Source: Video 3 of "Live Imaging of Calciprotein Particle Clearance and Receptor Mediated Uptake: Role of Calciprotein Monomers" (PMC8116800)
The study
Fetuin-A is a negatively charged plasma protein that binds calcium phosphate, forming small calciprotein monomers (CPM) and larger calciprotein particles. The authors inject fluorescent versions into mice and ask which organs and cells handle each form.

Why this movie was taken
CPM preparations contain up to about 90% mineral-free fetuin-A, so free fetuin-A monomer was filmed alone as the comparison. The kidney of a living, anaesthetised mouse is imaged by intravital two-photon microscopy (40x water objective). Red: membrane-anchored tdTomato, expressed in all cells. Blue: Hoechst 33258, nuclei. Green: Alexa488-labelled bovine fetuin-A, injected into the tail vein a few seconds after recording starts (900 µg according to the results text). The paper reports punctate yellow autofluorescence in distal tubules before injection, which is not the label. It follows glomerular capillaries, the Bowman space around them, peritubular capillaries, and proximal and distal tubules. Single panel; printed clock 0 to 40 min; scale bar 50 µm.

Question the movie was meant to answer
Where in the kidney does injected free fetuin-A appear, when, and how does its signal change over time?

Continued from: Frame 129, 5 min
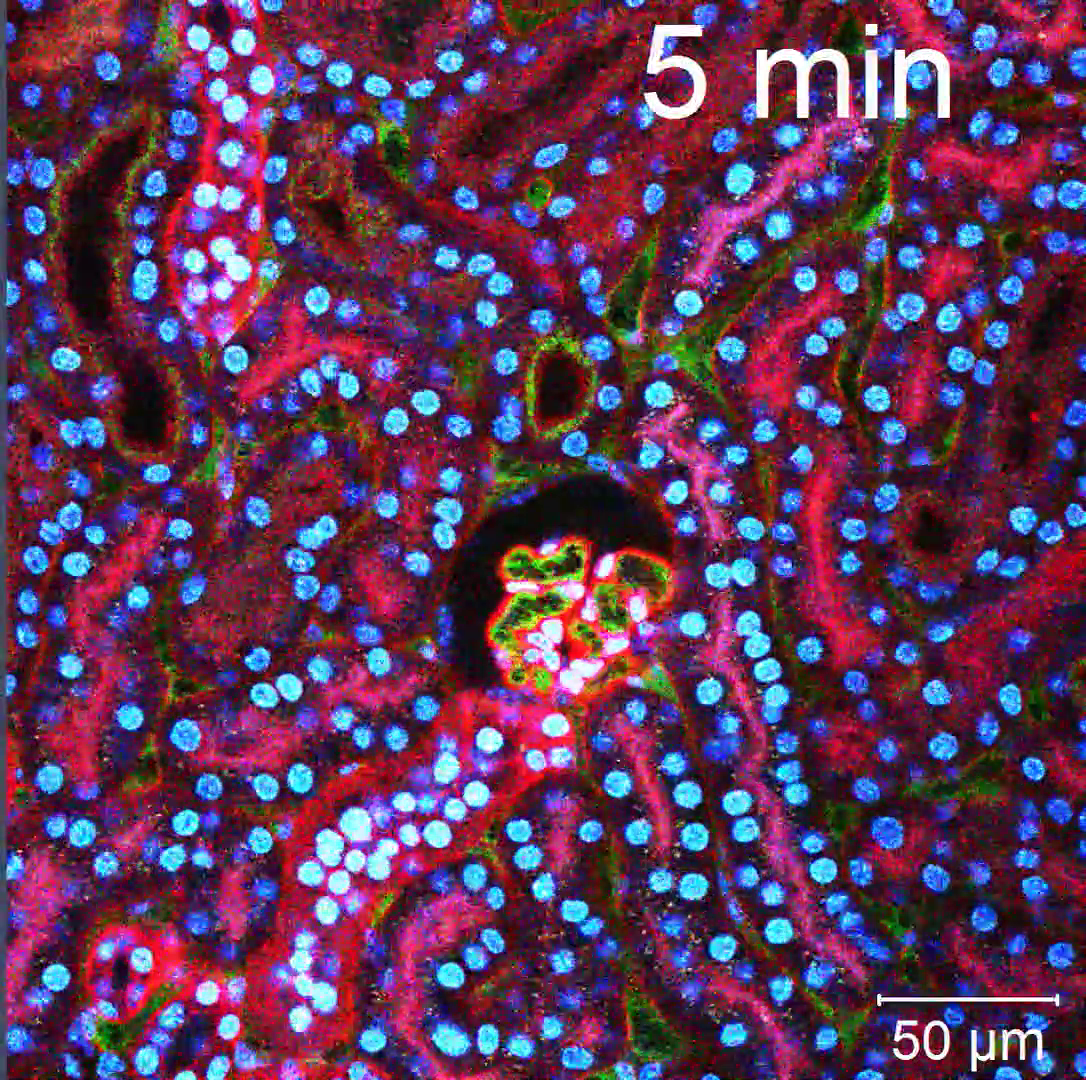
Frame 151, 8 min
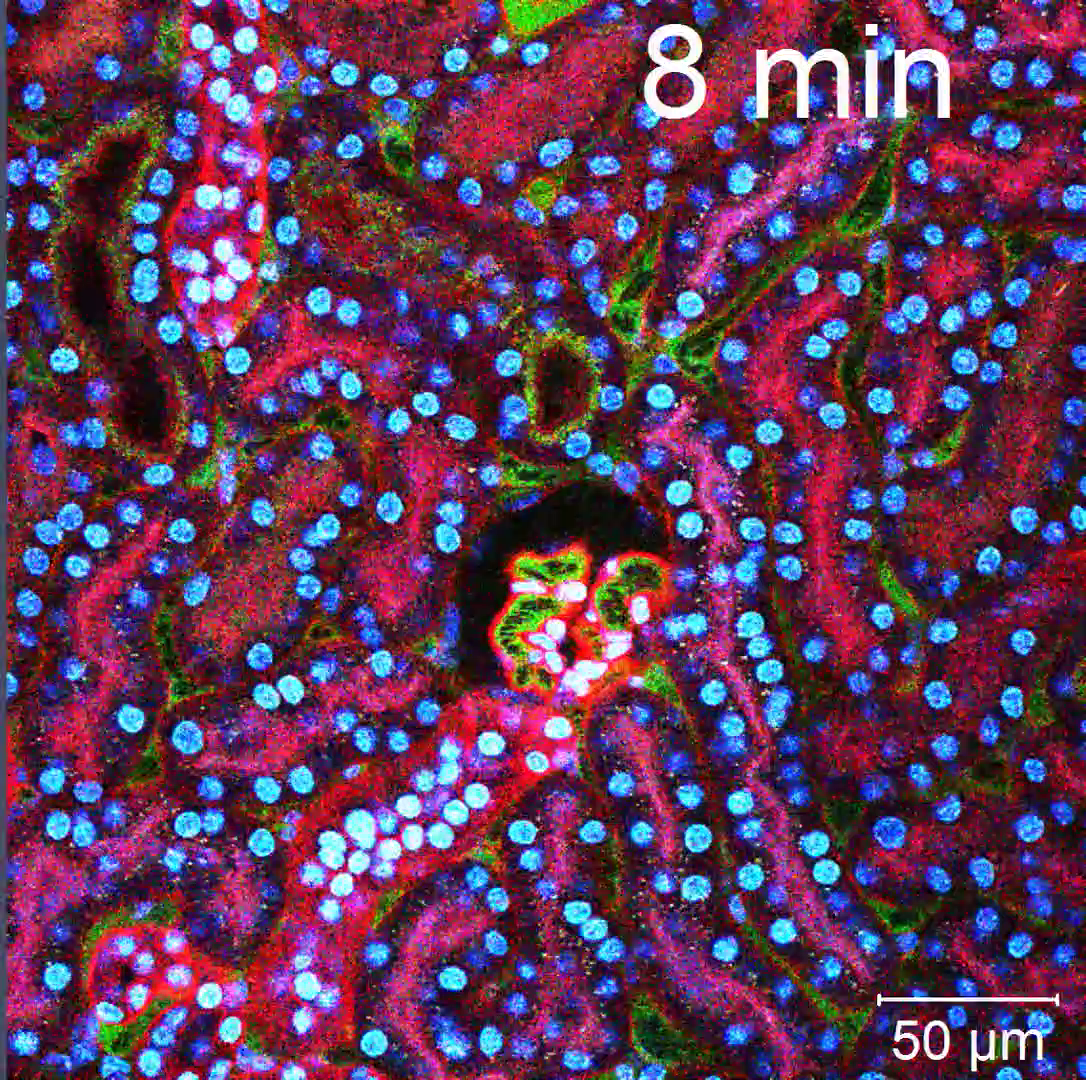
The proximal cells that captured fetuin-A are collecting more of it, still close to the lumen. Around the open lumen just above the glomerulus, the thin apical rim of label becomes a brighter, coarser band of grains, but the band stays centred about 11 µm from the middle of the lumen, some 3 to 4 µm short of the ring of nuclei. This fits continued delivery to brush border and early endosomes, with some vesicles fusing or enlarging, rather than clear transport toward the nuclei. The long open tubule at the upper left also looks grainier. Similar grains line the winding segment that filled shortly after the lumen above the glomerulus, so these two are probably one early proximal stretch. The upper-left tubule opened before either and may be a separate nephron or an upstream part.

Fetuin-A also persists in plasma: capillary label recovers soon after 5 min and is still clear at 8 min, though typically a little below its 2 min level. Bowman space stays dark. Several unlabelled lumens near the right edge close and refill with tdTomato-rich brush border, so their distension was temporary.

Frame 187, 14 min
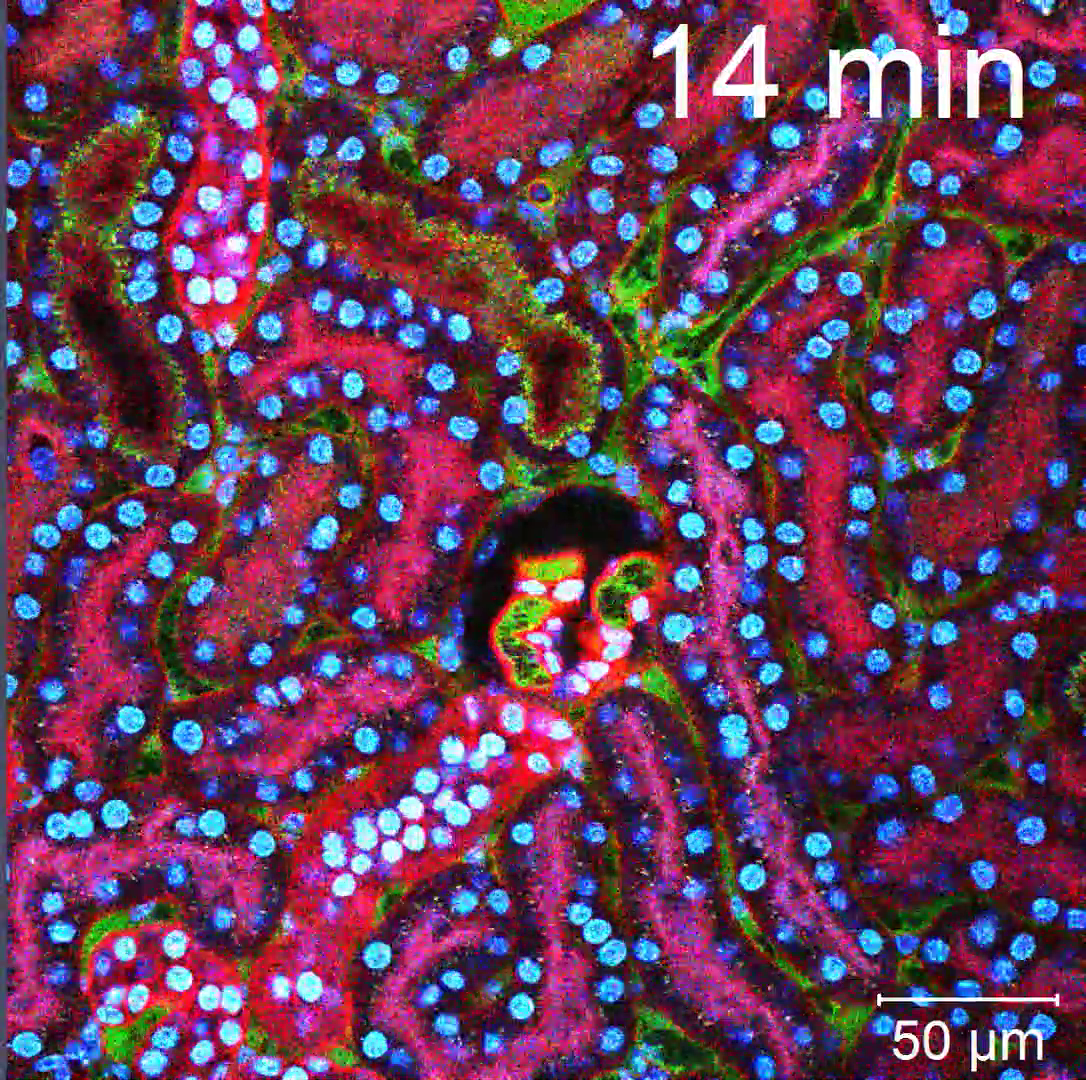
The early proximal tubule moves its captured fetuin-A inward while the protein continues to circulate. From 8 to 13 min, the winding segment above the glomerulus gains grains gradually. Around the neighbouring open lumen the label strengthens, and its band shifts about 1.3 µm outward from the lumen while the ring of nuclei stays at the same distance. This fits cargo passing from brush border and early endosomes into deeper vesicles, probably late endosomes or lysosomes, while filtrate supplies more; a slow drift of the section could contribute a little.

At 14 min the optical plane is briefly displaced: the glomerular tuft is cut differently and many nuclei change together. This momentary section shows the winding segment running directly into the open lumen, both lined by label, so these two are one tubule, as suspected; the long tubule at the upper left is not shown joining them.

Bowman space remains dark and capillaries stay labelled, though most look modestly dimmer than at 2 min, which fits slow loss from plasma but could partly be focus or bleaching. Speckled segments still gain no clear apical rim.

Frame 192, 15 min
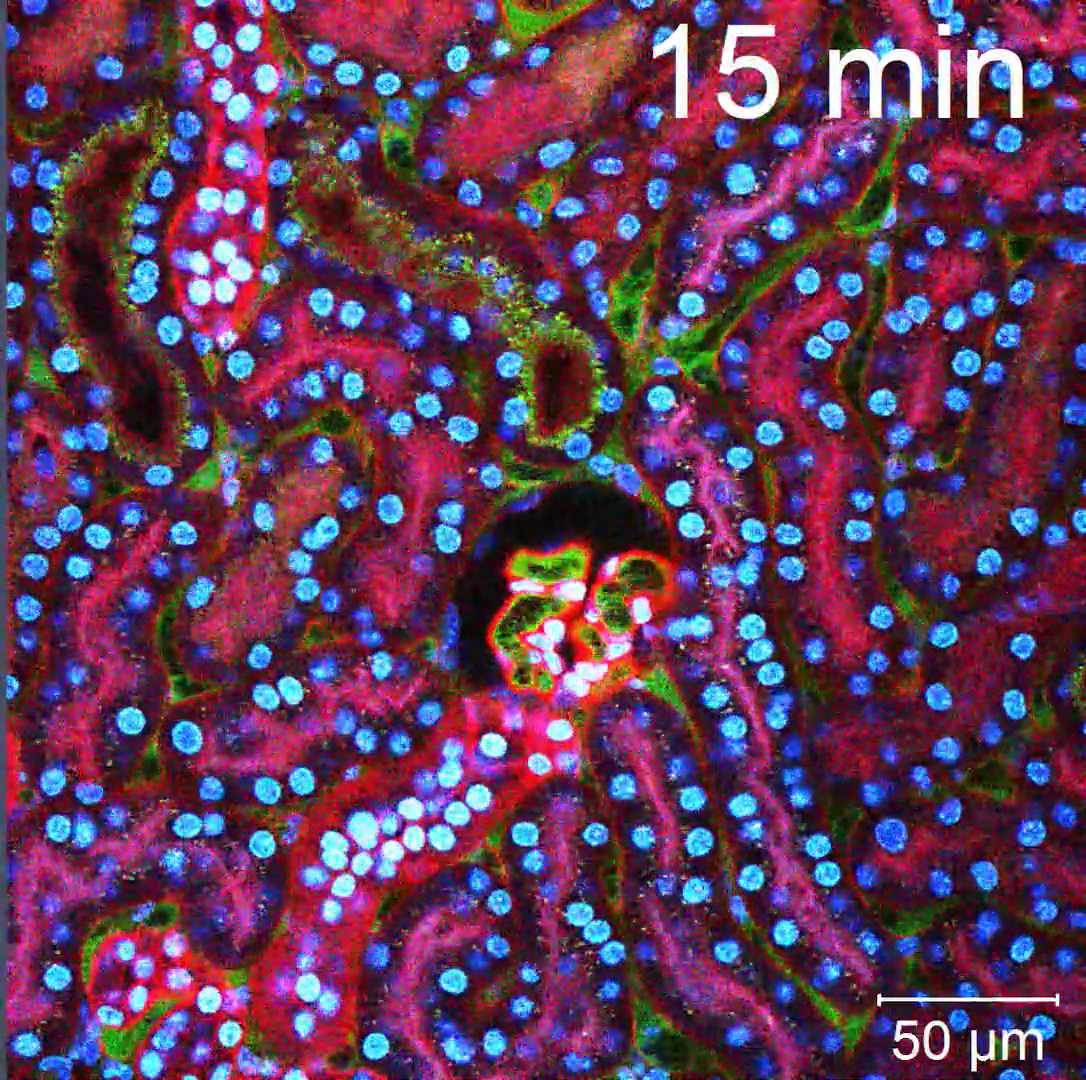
Fetuin-A handling does not measurably advance over this clock minute: the early proximal cells retain their label, and the protein still circulates in plasma. The plane returns early in the interval to about where it was before 14 min, then holds. In this section, the winding segment above the glomerulus is partly grazed, with nuclei among its grains, so its scattered label reflects a cut through the cell bodies rather than new inward transport. Where the neighbouring open lumen is cut more squarely, the grains still lie between lumen and nuclei, consistent with apical endocytic vesicles. The upper-left tubule now shows one continuous lumen with label along both sides, so uptake extends along this whole visible stretch.

Capillary and glomerular label alternates between nearly uniform and streaked from frame to frame, probably as plasma-rich gaps and red cells pass. A vessel that is dim in a single frame is therefore not evidence of clearance. Bowman space stays dark, and the speckled segments still lack a clear apical rim.

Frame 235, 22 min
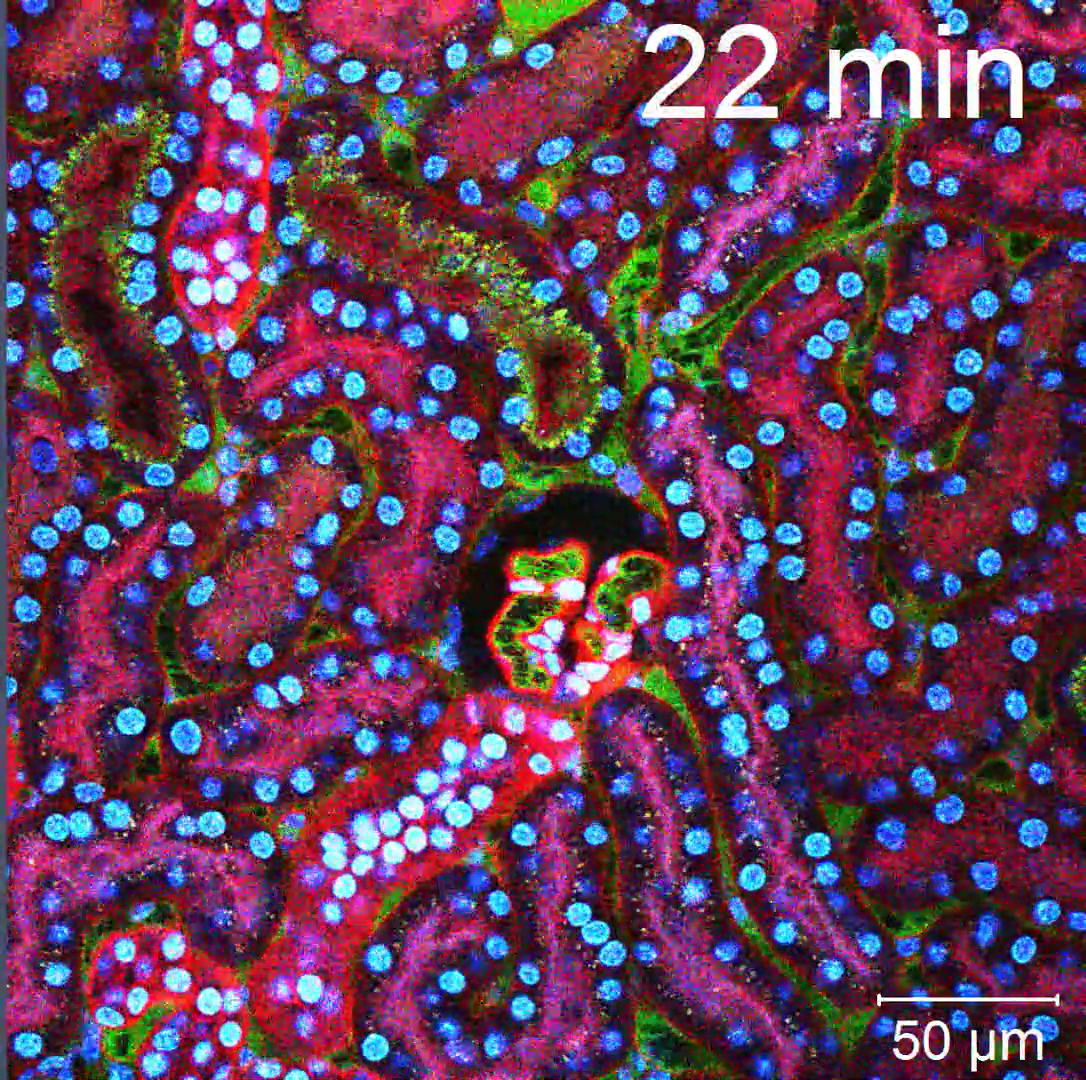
The early proximal tubule goes on accumulating fetuin-A while the protein still circulates. From 15 to 22 min, the grains around the lumen above the glomerulus and along its winding continuation, which lies downstream if the early filtrate pulse shows the direction of flow, gradually become brighter and coarser. Most neighbouring nuclei keep their places, so refocusing is a weaker explanation than before. The grains remain mainly between lumen and nuclei, which fits continued apical endocytosis, with cargo probably gathering in larger endosomes or lysosomes. Label is denser near the glomerulus than along the continuation, as expected if the first cells to meet filtrate take most of it. Uptake and storage therefore seem to outpace loss of fluorescence from these cells, though the label cannot show whether the protein is intact.

The same tubule and the upper-left one partly lose their dark lumens as tdTomato haze spreads inward, most clearly toward the end. The brush borders are probably coming together as luminal distension eases, although a slight tilt in the section could contribute. Plasma label flickers but persists, Bowman space stays dark, and the speckled segments still gain no comparable rim.

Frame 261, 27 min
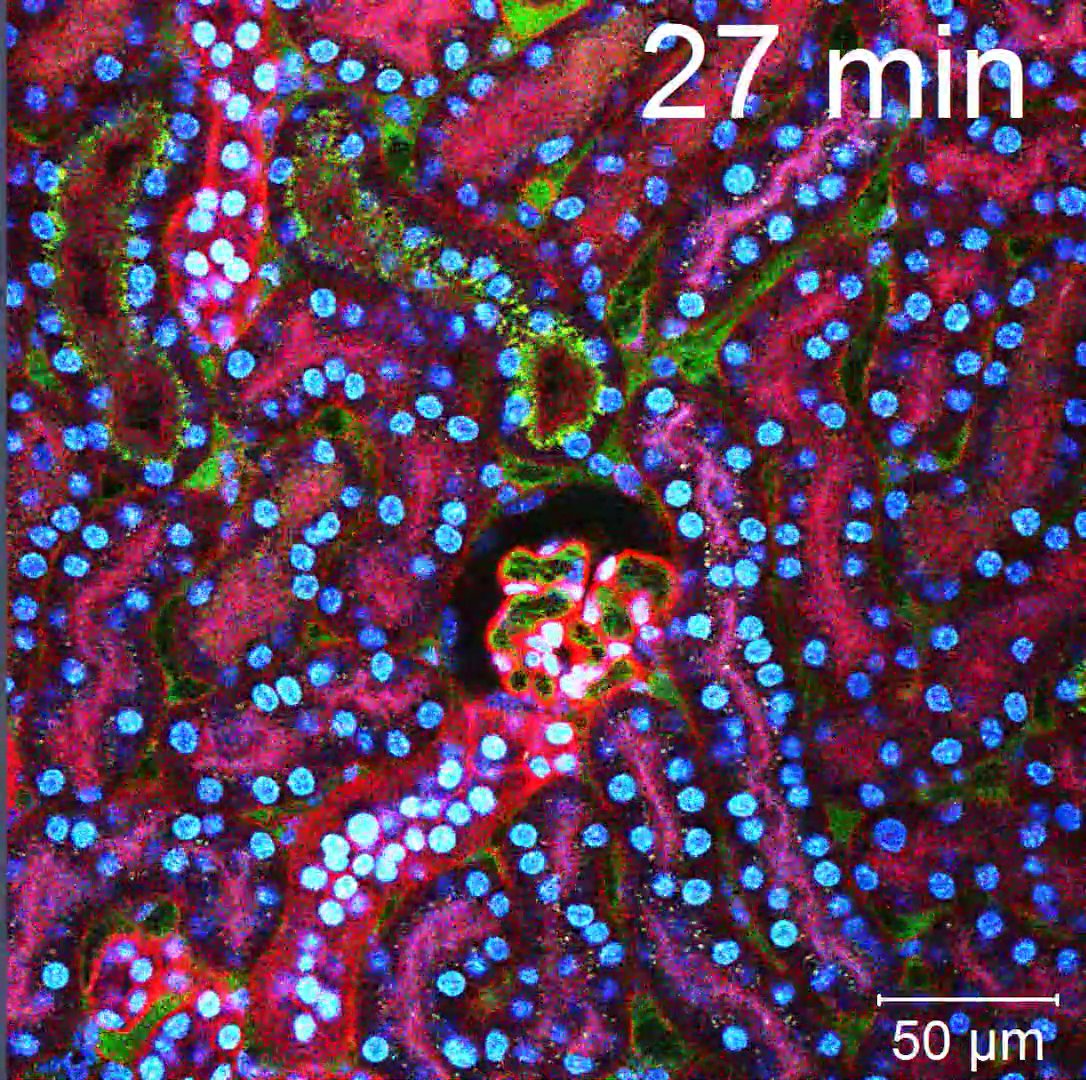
The early proximal tubule holds on to its captured fetuin-A, with no clear gain beyond 22 min, while the protein still circulates. Its cells keep a coarse apical band until about 25 min. The plane then shifts, exposing different glomerular loops and nuclei. In the new section, grains still ring the lumen above the glomerulus on the luminal side of the nuclei, so this apical store extends through the tubule's depth. The sparser grains among nuclei in the winding segment fit a grazing cut, not loss or inward transport.

That lumen looks dark-centred again after the shift, so how far it appears closed depends partly on section depth.

From about 23 min, a Hoechst-stained nucleus sits inside the upper glomerular loop and moves steadily from one end toward the other, about 11 µm in just over 3 min, or roughly 3 µm per minute. Free blood cells would pass in well under a second, so this is probably a leukocyte crawling on the capillary wall, as retained and migrating monocytes and neutrophils do in uninflamed glomeruli (PMC10909409). Bowman space stays dark, and the speckled segments still lack a comparable rim.

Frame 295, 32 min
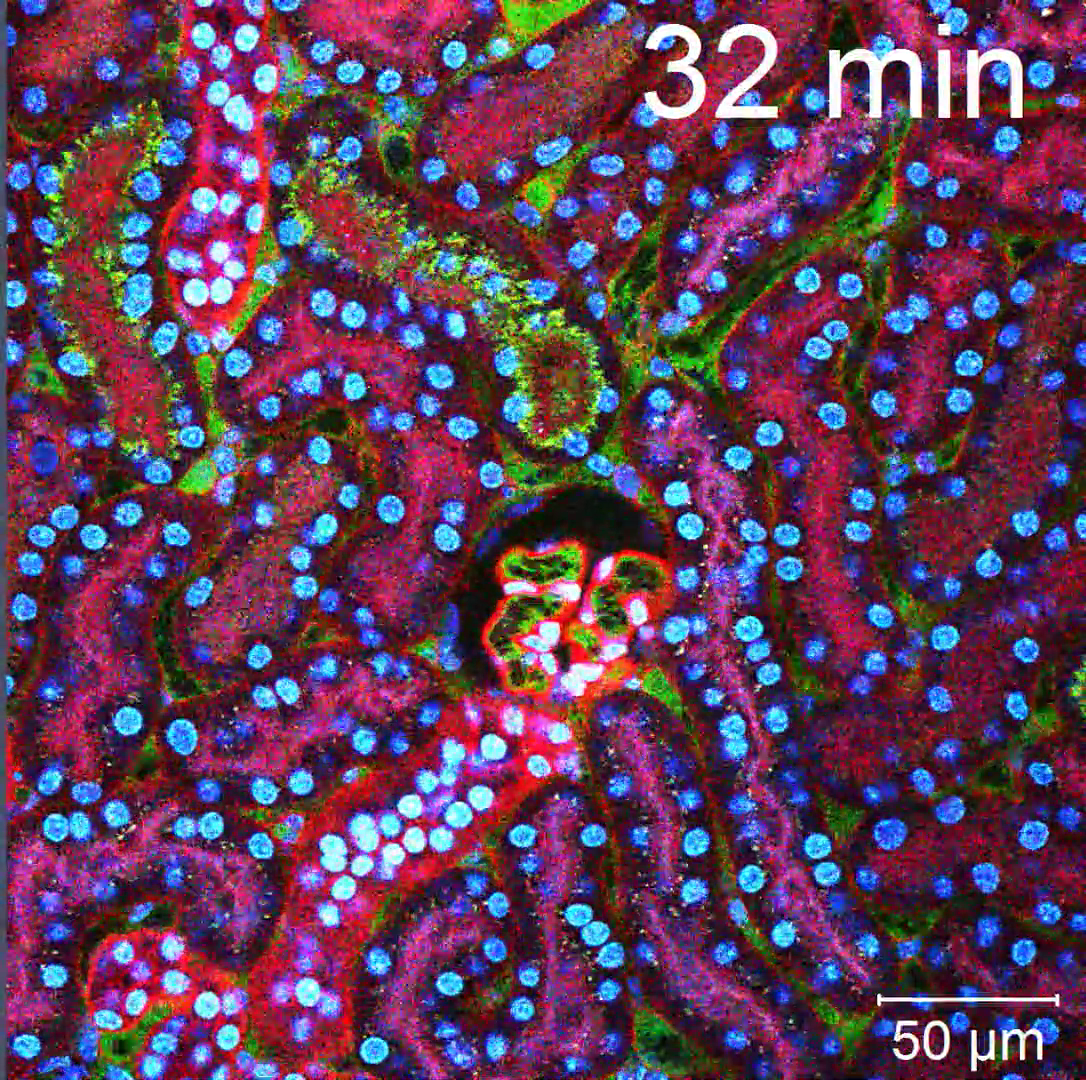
The early proximal tubule narrows its lumen while keeping its fetuin-A store. From 27 min the dark centres of the upper-left tubule and of the lumen above the glomerulus fill with tdTomato-rich haze. Between 27 and 29 min the plane drifts back, with nuclei in the blind-looking tubule rearranged, to nearly the level seen before 25 min. At that matching level the lower part of the upper-left lumen, still dark at 24 min, is now filled by brush border, so luminal distension is really easing and section depth is only a secondary factor.

The winding segment is now cut through its brush border core, with coarse grains along its flanks, mainly between brush border and nuclei. This supports apical vesicle storage. The grains look brighter than at 27 min, but the changed plane explains much of that; from 29 to 32 min any gain is slight.

The probable leukocyte nucleus is no longer distinct in the upper glomerular loop after about 28 min, so the cell has moved on or left the plane. Fetuin-A still circulates, Bowman space stays dark, and speckled segments still lack a comparable rim.

